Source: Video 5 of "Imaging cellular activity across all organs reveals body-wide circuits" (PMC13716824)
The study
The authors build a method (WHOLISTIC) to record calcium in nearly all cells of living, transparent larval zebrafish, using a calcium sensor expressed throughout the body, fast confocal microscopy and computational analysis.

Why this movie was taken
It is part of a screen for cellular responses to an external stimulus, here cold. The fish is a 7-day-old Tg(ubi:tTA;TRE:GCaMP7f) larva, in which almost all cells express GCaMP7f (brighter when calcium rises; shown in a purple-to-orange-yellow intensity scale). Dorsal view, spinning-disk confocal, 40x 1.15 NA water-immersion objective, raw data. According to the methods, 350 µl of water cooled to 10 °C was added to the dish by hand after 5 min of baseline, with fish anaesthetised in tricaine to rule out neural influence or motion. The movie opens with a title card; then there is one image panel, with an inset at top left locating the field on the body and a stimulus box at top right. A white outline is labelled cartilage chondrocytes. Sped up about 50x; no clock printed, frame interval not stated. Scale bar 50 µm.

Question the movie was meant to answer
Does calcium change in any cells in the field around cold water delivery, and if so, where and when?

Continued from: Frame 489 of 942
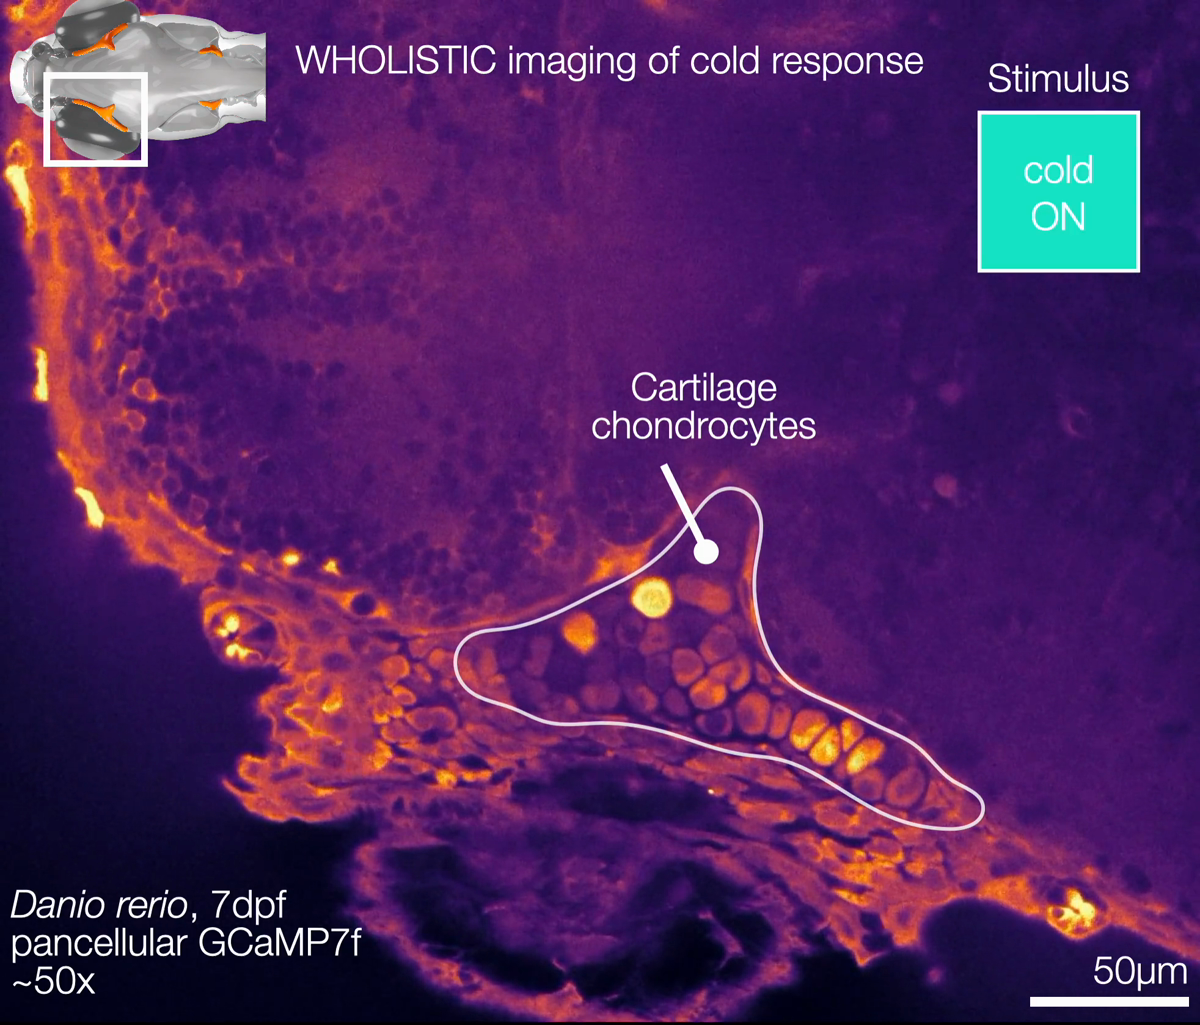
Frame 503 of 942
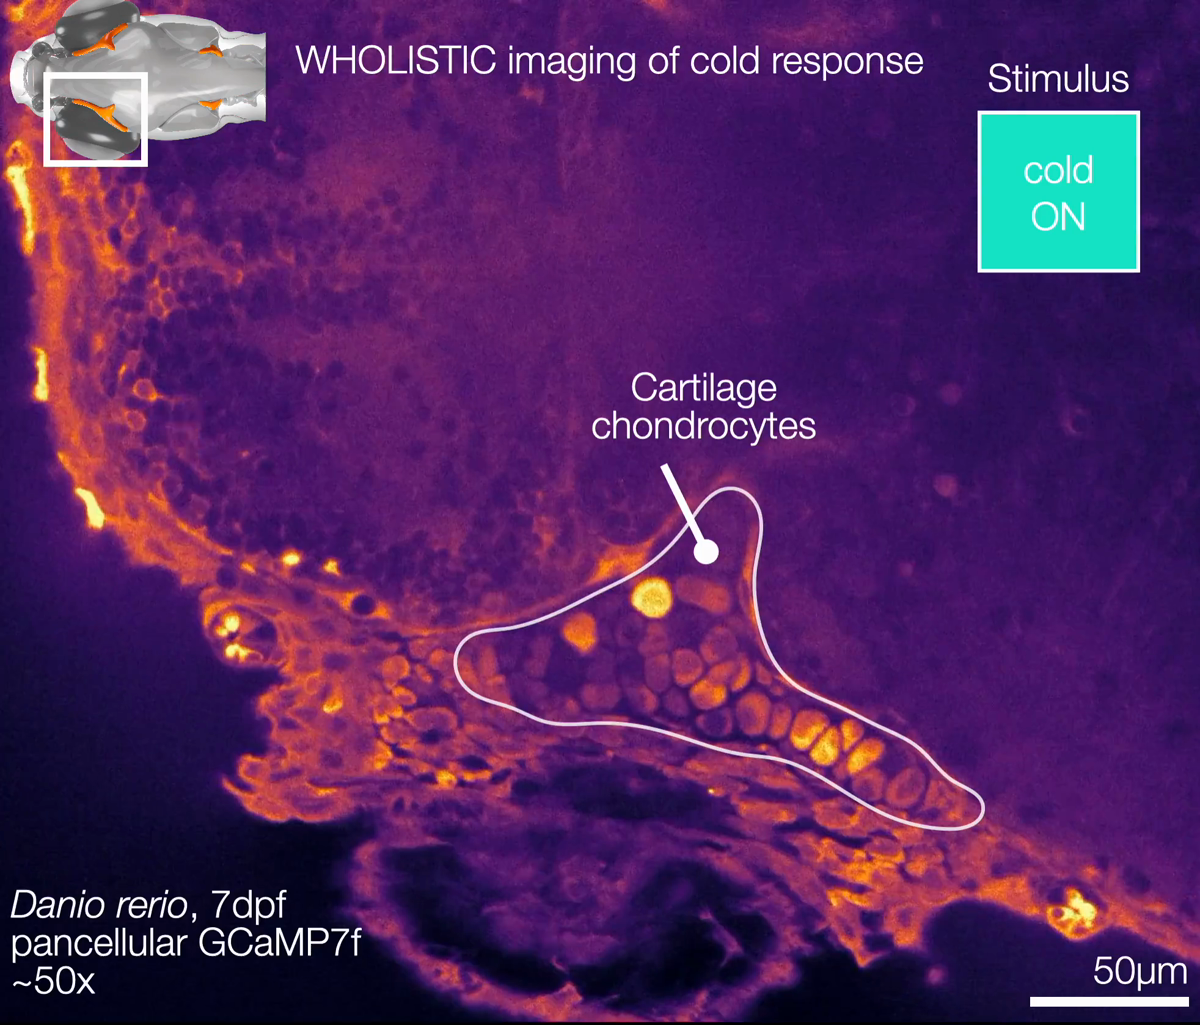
The chondrocytes still show no coordinated calcium rise, although the cold has now been on for about 25 seconds of real time, if the movie plays at a usual frame rate. The round cell near the apex and the bright group in the tail-side arm roughly hold their earlier signal, while most neighbours stay dim. Heat should cross this tissue far faster than that, so the delay probably reflects slow mixing of the bath, a threshold not yet reached, or a slow step inside the cells.

The skin between neuromast and cartilage is finishing its recovery from the pre-cold transient: the ridges that were still bright at delivery fade steadily to the level they had before that transient, with no change of pace when the cold comes on. A few faint chondrocytes change apparent outline, but neither skin, cartilage nor eye moves sideways, so this is probably the slow focal drift seen earlier and gives no sign that the added water pushed the tissue. Along the head, the signal of one thin surface cell lengthens, and one cell at the forebrain's edge lights for a single image; both fit continued spontaneous activity.

The neuromasts stay much as before, giving no sign of a strong hair-cell response to flow.

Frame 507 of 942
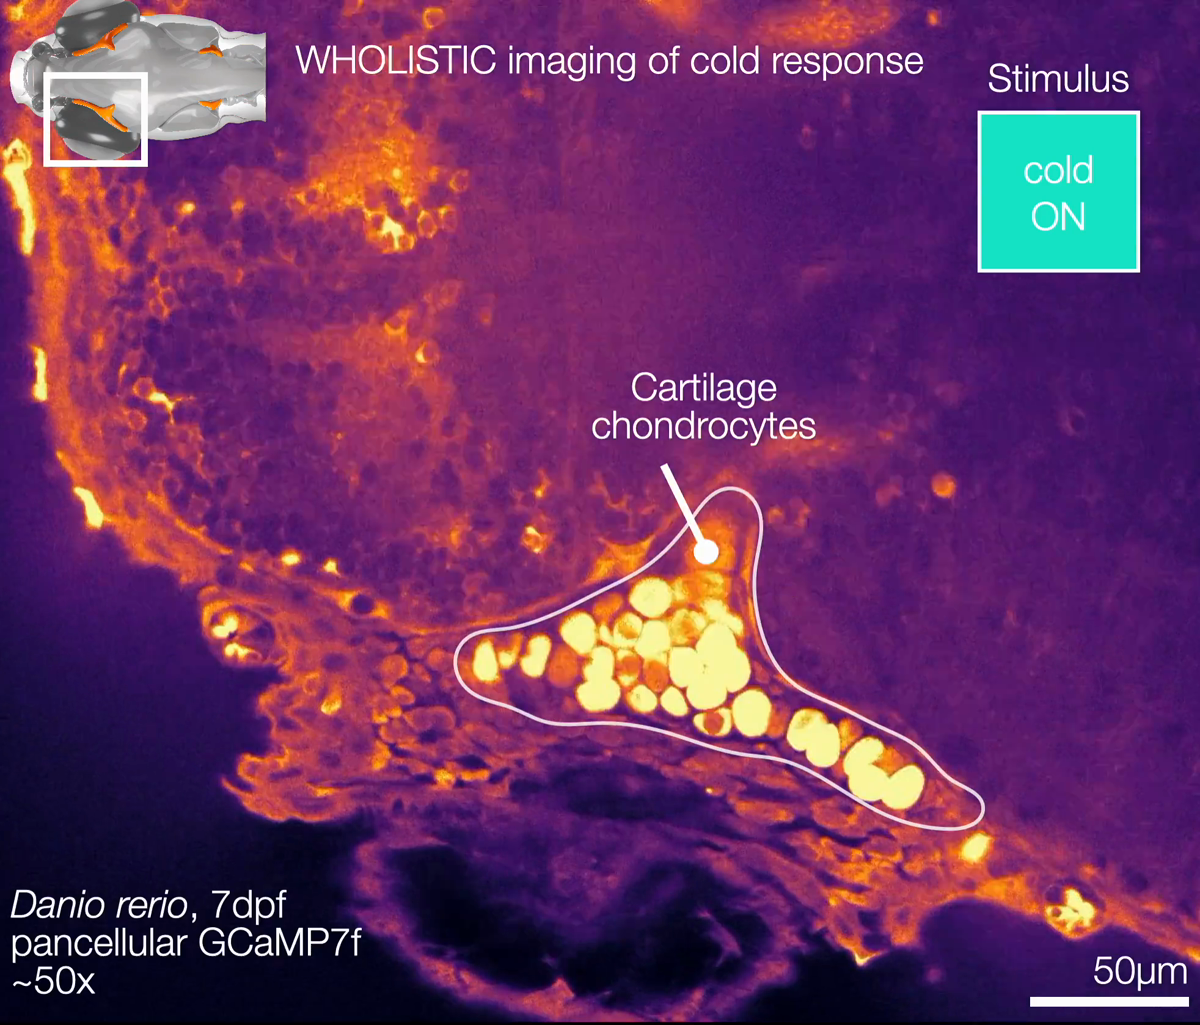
The chondrocytes now respond to the cold together. Between two successive images, about 7 seconds apart at a usual playback rate, most of them go from dim to the top of the GCaMP7f scale in both arms and the body of the cartilage, hiding their true peaks. Such a near-synchronous rise suggests that each cell reaches a shared threshold, perhaps opening cold-sensitive channels or releasing stores, though a relay faster than the image interval would be missed. A few stay intermediate, and one shows a bright rim around a dimmer centre, probably its nucleus.

In the same image, two broad forebrain patches and scattered cells brighten, and the eye tissue beside the cartilage jumps by about 2 to 3 µm. Neurons and movement are therefore not fully silenced by tricaine. A twitch, or a contraction set off by cold, could load the cartilage, so a mechanical trigger competes with direct cold sensing; larval zebrafish chondrocytes respond to ultrasound in other work [PMC12021083]. Skin and neuromasts barely change, which argues against a general sensor artefact or uniform pump failure. A cell just beyond the tail-side arm lights up too.

Many faint chondrocytes, and some areas I took for matrix, were evidently sensor-bearing cells with low resting calcium, so transgene silencing explains less of their dimness than I suggested.

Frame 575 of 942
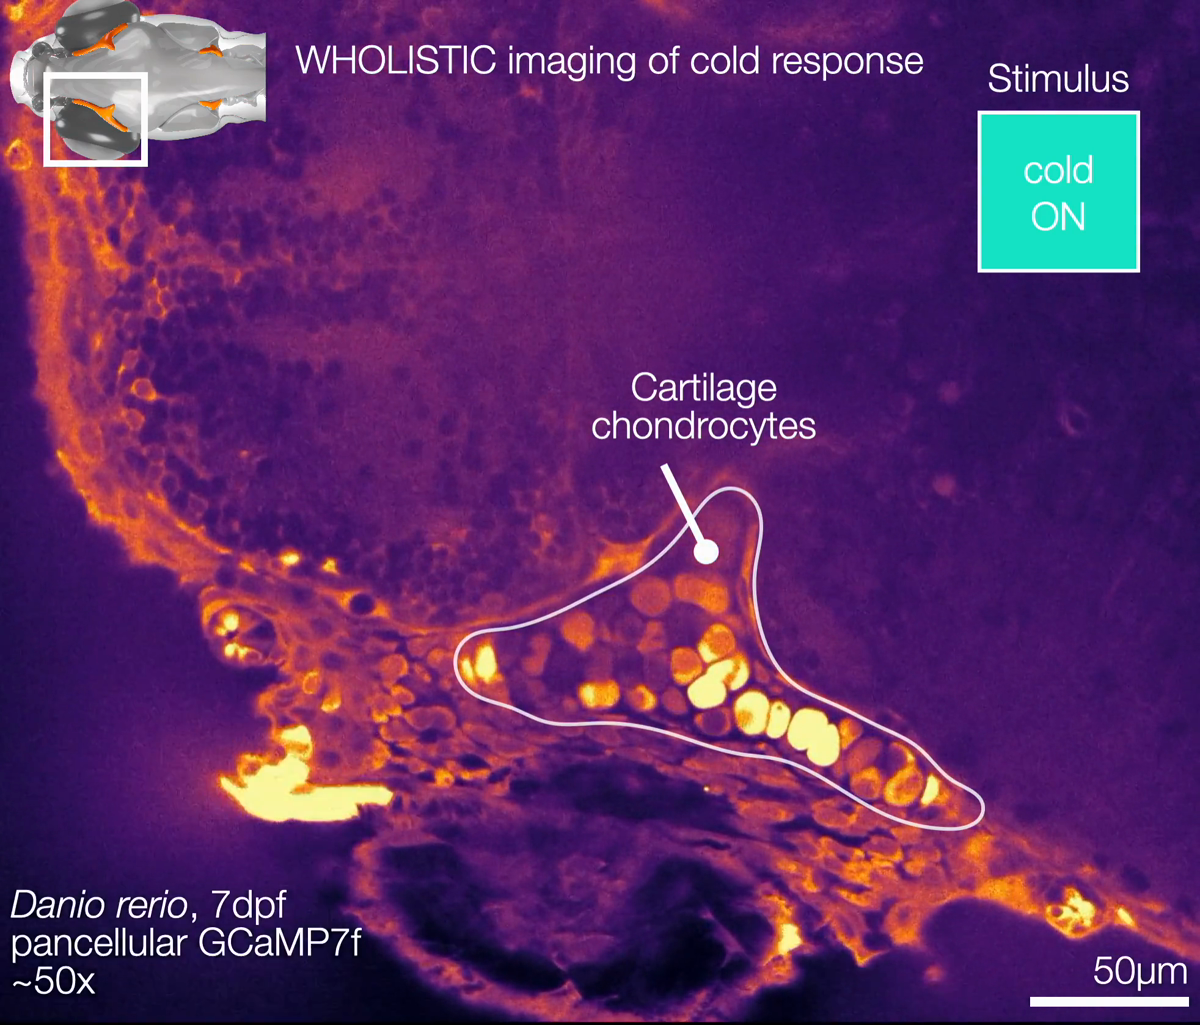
The chondrocytes are now clearing the calcium that cold raised, even though the cold marker stays on, so the response is a transient. Cells in the upper tip and those bridging to the tail-side arm peak one image later than the rest, about 7 seconds at a usual playback rate, so onset was not fully synchronous. The cartilage as a whole loses half its rise in about 80 seconds, and roughly a third remains at the end. Most of the head-side arm and body dims first and the far tail-side cells later, while a row between them and one cell at the head-side tip remain saturated.

Such uneven recovery suggests that cells differ in calcium load, pump capacity or continuing entry. Channel desensitisation, store depletion or rewarming of the bath could each end the rise, and temperature is not shown.

The forebrain quietens and the displaced eye tissue largely returns within about half a minute, so neither sustained neural firing nor lasting displacement probably maintains the chondrocyte signal. Just before the end, a skin patch near the neuromast abruptly saturates, and a small spot lights on the eye's tail-side edge. The patch resembles the pre-cold skin transients and comes long after the chondrocyte rise, so it cannot be credited to cold.

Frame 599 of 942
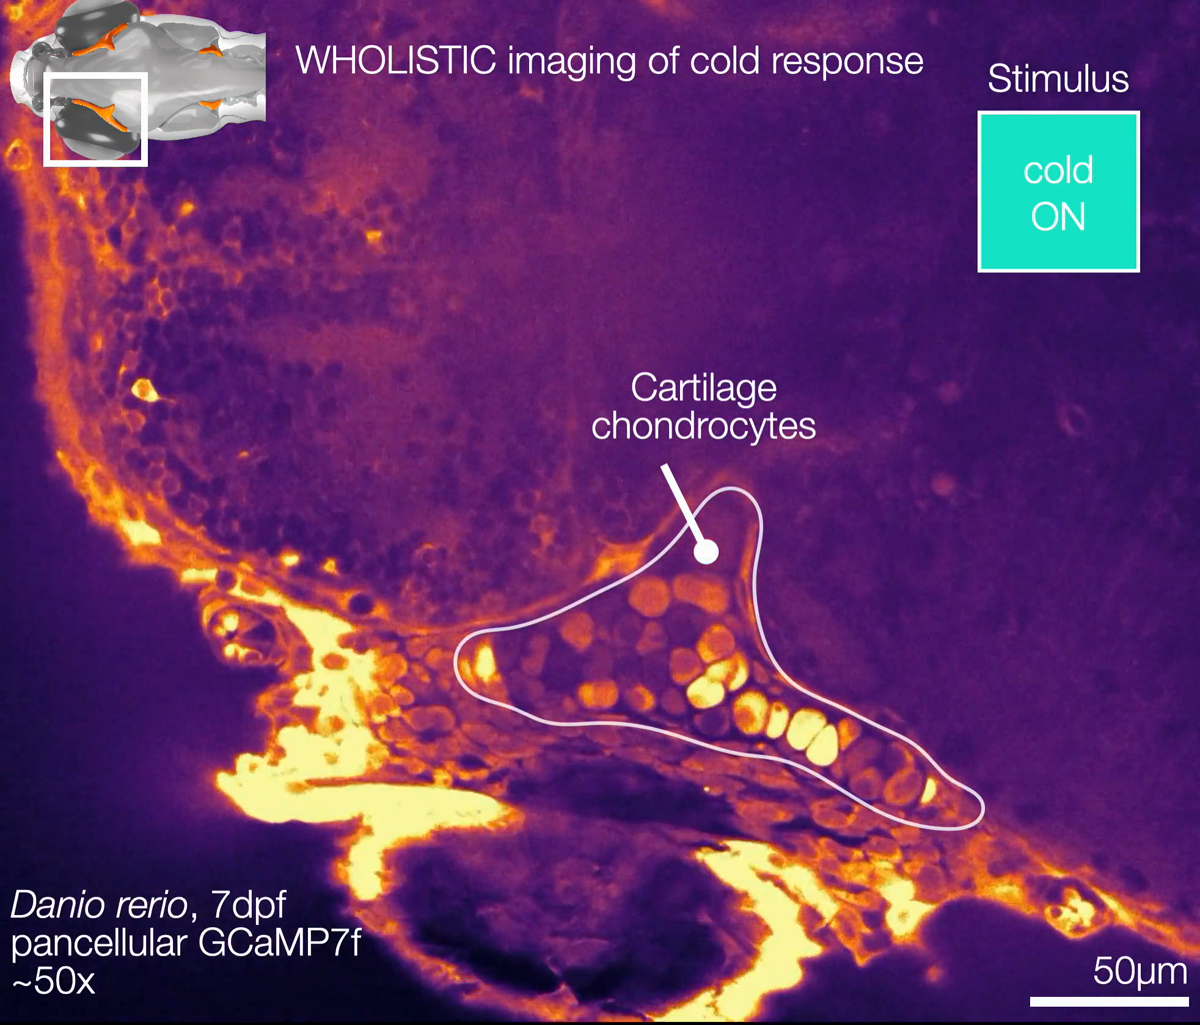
The skin is now carrying a spreading calcium wave while the chondrocytes go on clearing theirs. From the patch below the neuromast, neighbouring probable keratinocytes saturate in turn: first toward the neuromast, then along the head surface and over the eye's edge. At usual playback the front moves roughly 1 to 2 µm per second, far slower than heat conduction, so cells probably relay it through released ATP or gap junctions. A second focus at the eye's tail-side edge grows at the same time, and skin toward the second neuromast lights too, so the signal either has several origins or connects outside this plane.

The wave reaches well beyond the pre-cold skin transients, so my earlier comparison was too narrow; a delayed cold response is possible, as are rewarming or handling stress. Skin between the neuromast and the first patch turns mottled by the end, suggesting recovery there, while the outer margin that lit first stays saturated.

The first neuromast joins briefly: a crescent-shaped cell on its outer rim rises and falls within about 25 seconds as the wave passes, while its central bright cells stay steady. Late in the interval the forebrain brightens diffusely and one of its cells flashes and begins to fade. No chondrocyte rises with it, so forebrain activity alone does not appear enough to fire them.

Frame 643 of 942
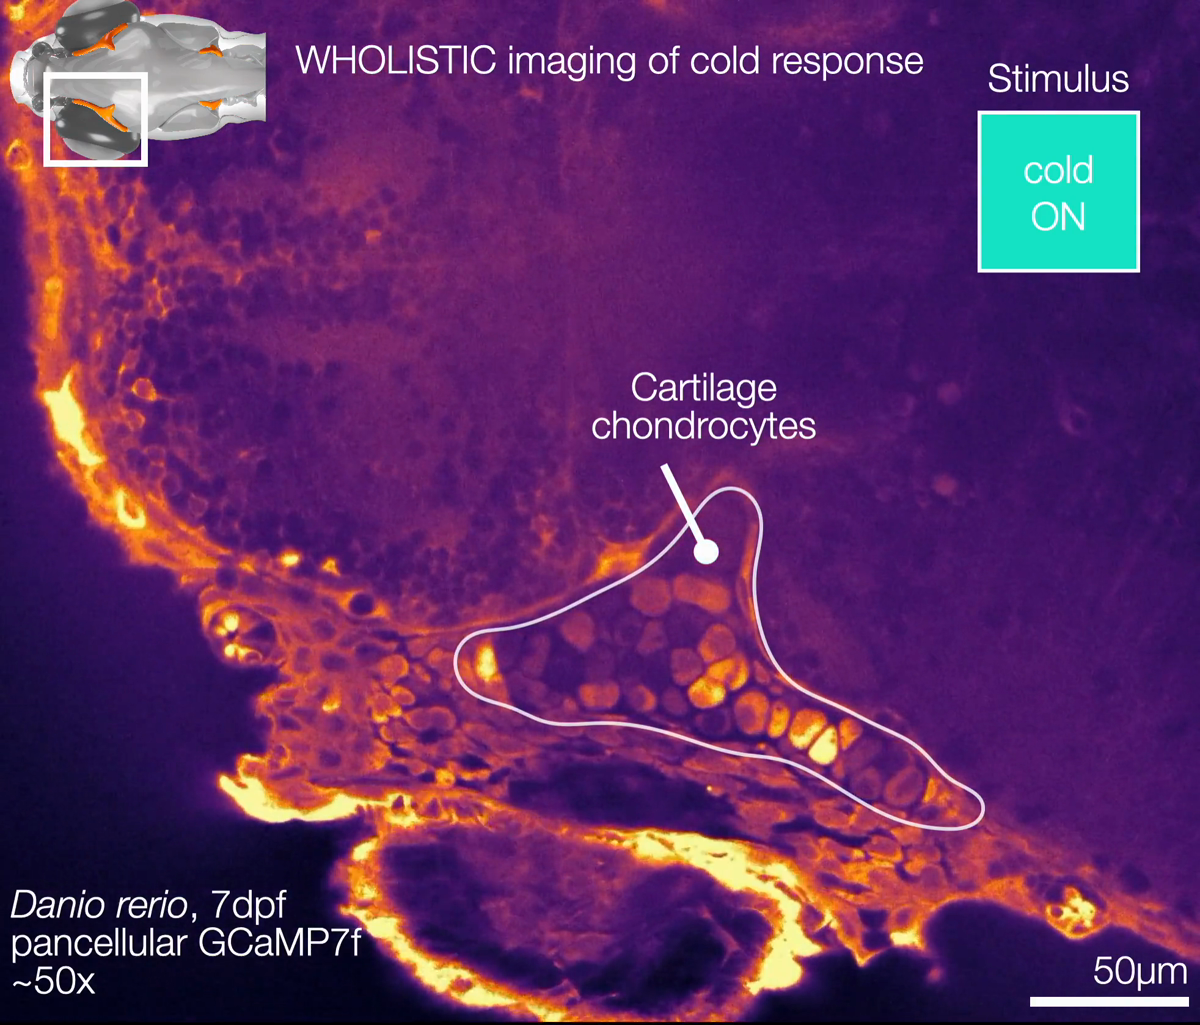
The skin wave is behaving like a self-renewing relay: its fronts keep advancing while many of the cells behind them clear their calcium. Most of the patch below the neuromast falls from saturation within about 40 seconds at usual playback, again showing probable keratinocytes with dark nuclei and moderate rims. Along the eye's edge, the two fronts converge and join, then the earlier-lit stretch on the head side turns mottled and dims. Another front creeps forward along the head surface, at probably under 1 µm per second, slower than before. Recovery does not simply follow recruitment: the outer margin, which lit before the rest, is still saturated at the end, and the eye's tail-side edge has stayed bright for over a minute. Transients therefore differ in length, perhaps because some cells have larger stores, weaker pumps or continuing entry. Cells already recovered do not visibly fire again, perhaps because their stores or receptors are still refractory.

Chondrocytes continue clearing separately. The tail-side row loses most of its saturation, leaving one or two very bright cells, and the bright cell at the head-side tip persists. With the neuromast rim cell back at its resting level and the late forebrain cell now faded, the wave remains mainly a skin event, its cause unresolved.

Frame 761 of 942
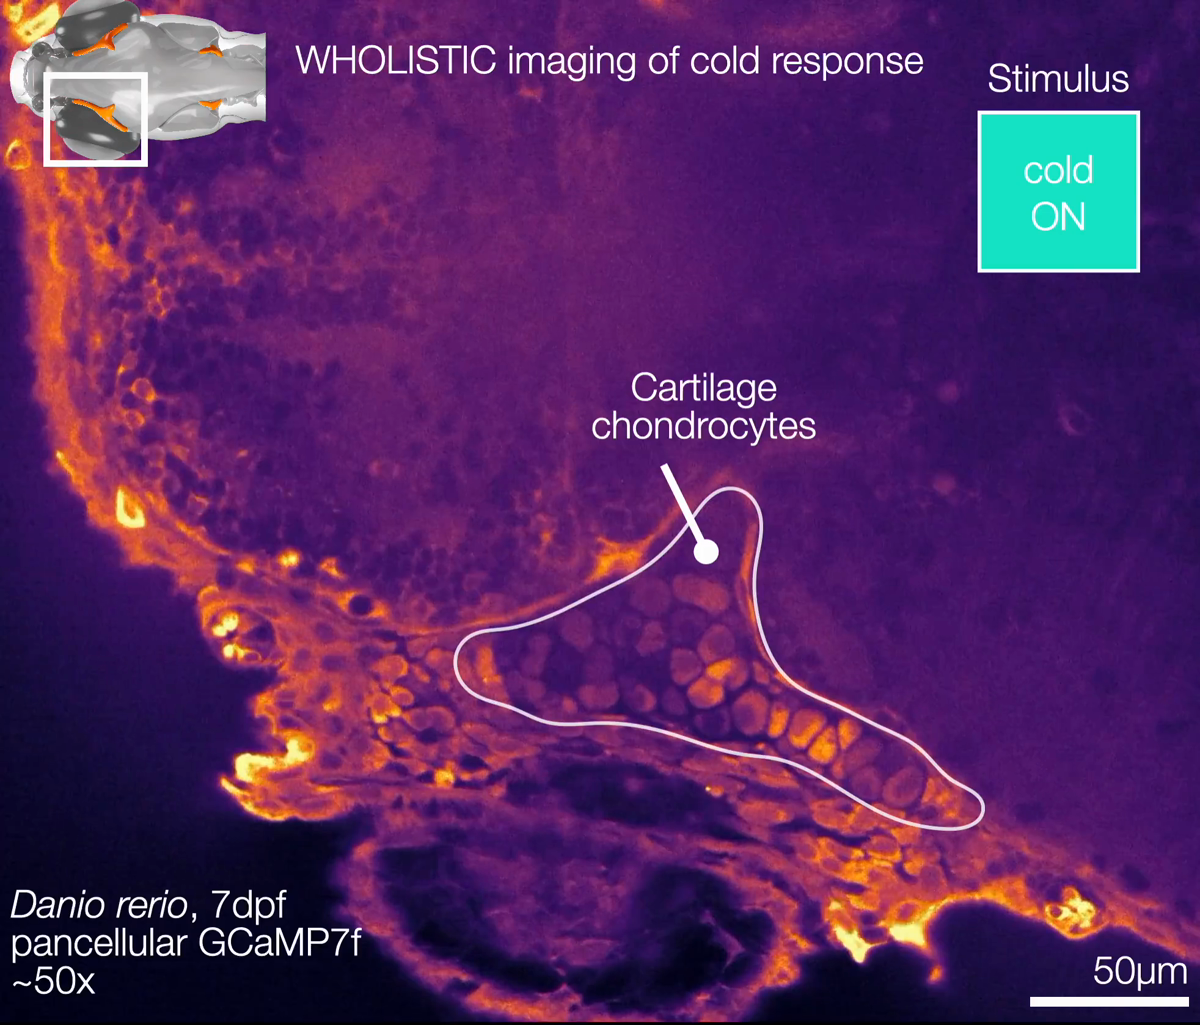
Scattered chondrocytes fire again with the cold still marked on, so the cold response has not left them permanently exhausted. About 45 seconds into the interval, at usual playback, the forebrain brightens diffusely and the eye tissue jumps by nearly 2 µm. In the next image, about 7 seconds later, chondrocytes start to rise: the round cell near the apex and one below it, then one just inside the head-side tip and two toward the tail-side arm. At the collective rise too, forebrain activity and eye movement accompanied the chondrocytes, though more strongly. A small movement loading the cartilage, or a shared neural or cold-related trigger, could explain both; two coincidences cannot choose between them. Most neighbours stay dim. The apex cell clears within about a minute, the cell at the tail-side junction more slowly.

The skin wave leaves the eye's edge, and skin between the eye and second neuromast, lit once before, saturates again. Skin along the outer margin below the first neuromast also stays bright for over a minute, bordering skin that had recovered, so any refractory period is brief.

The first neuromast is active at its rim: the crescent-shaped cell nears saturation and fades over about 80 seconds, and a patch on the rim toward the eye lights as the eye jumps. The bright central cells change little, and the second neuromast looks steady.

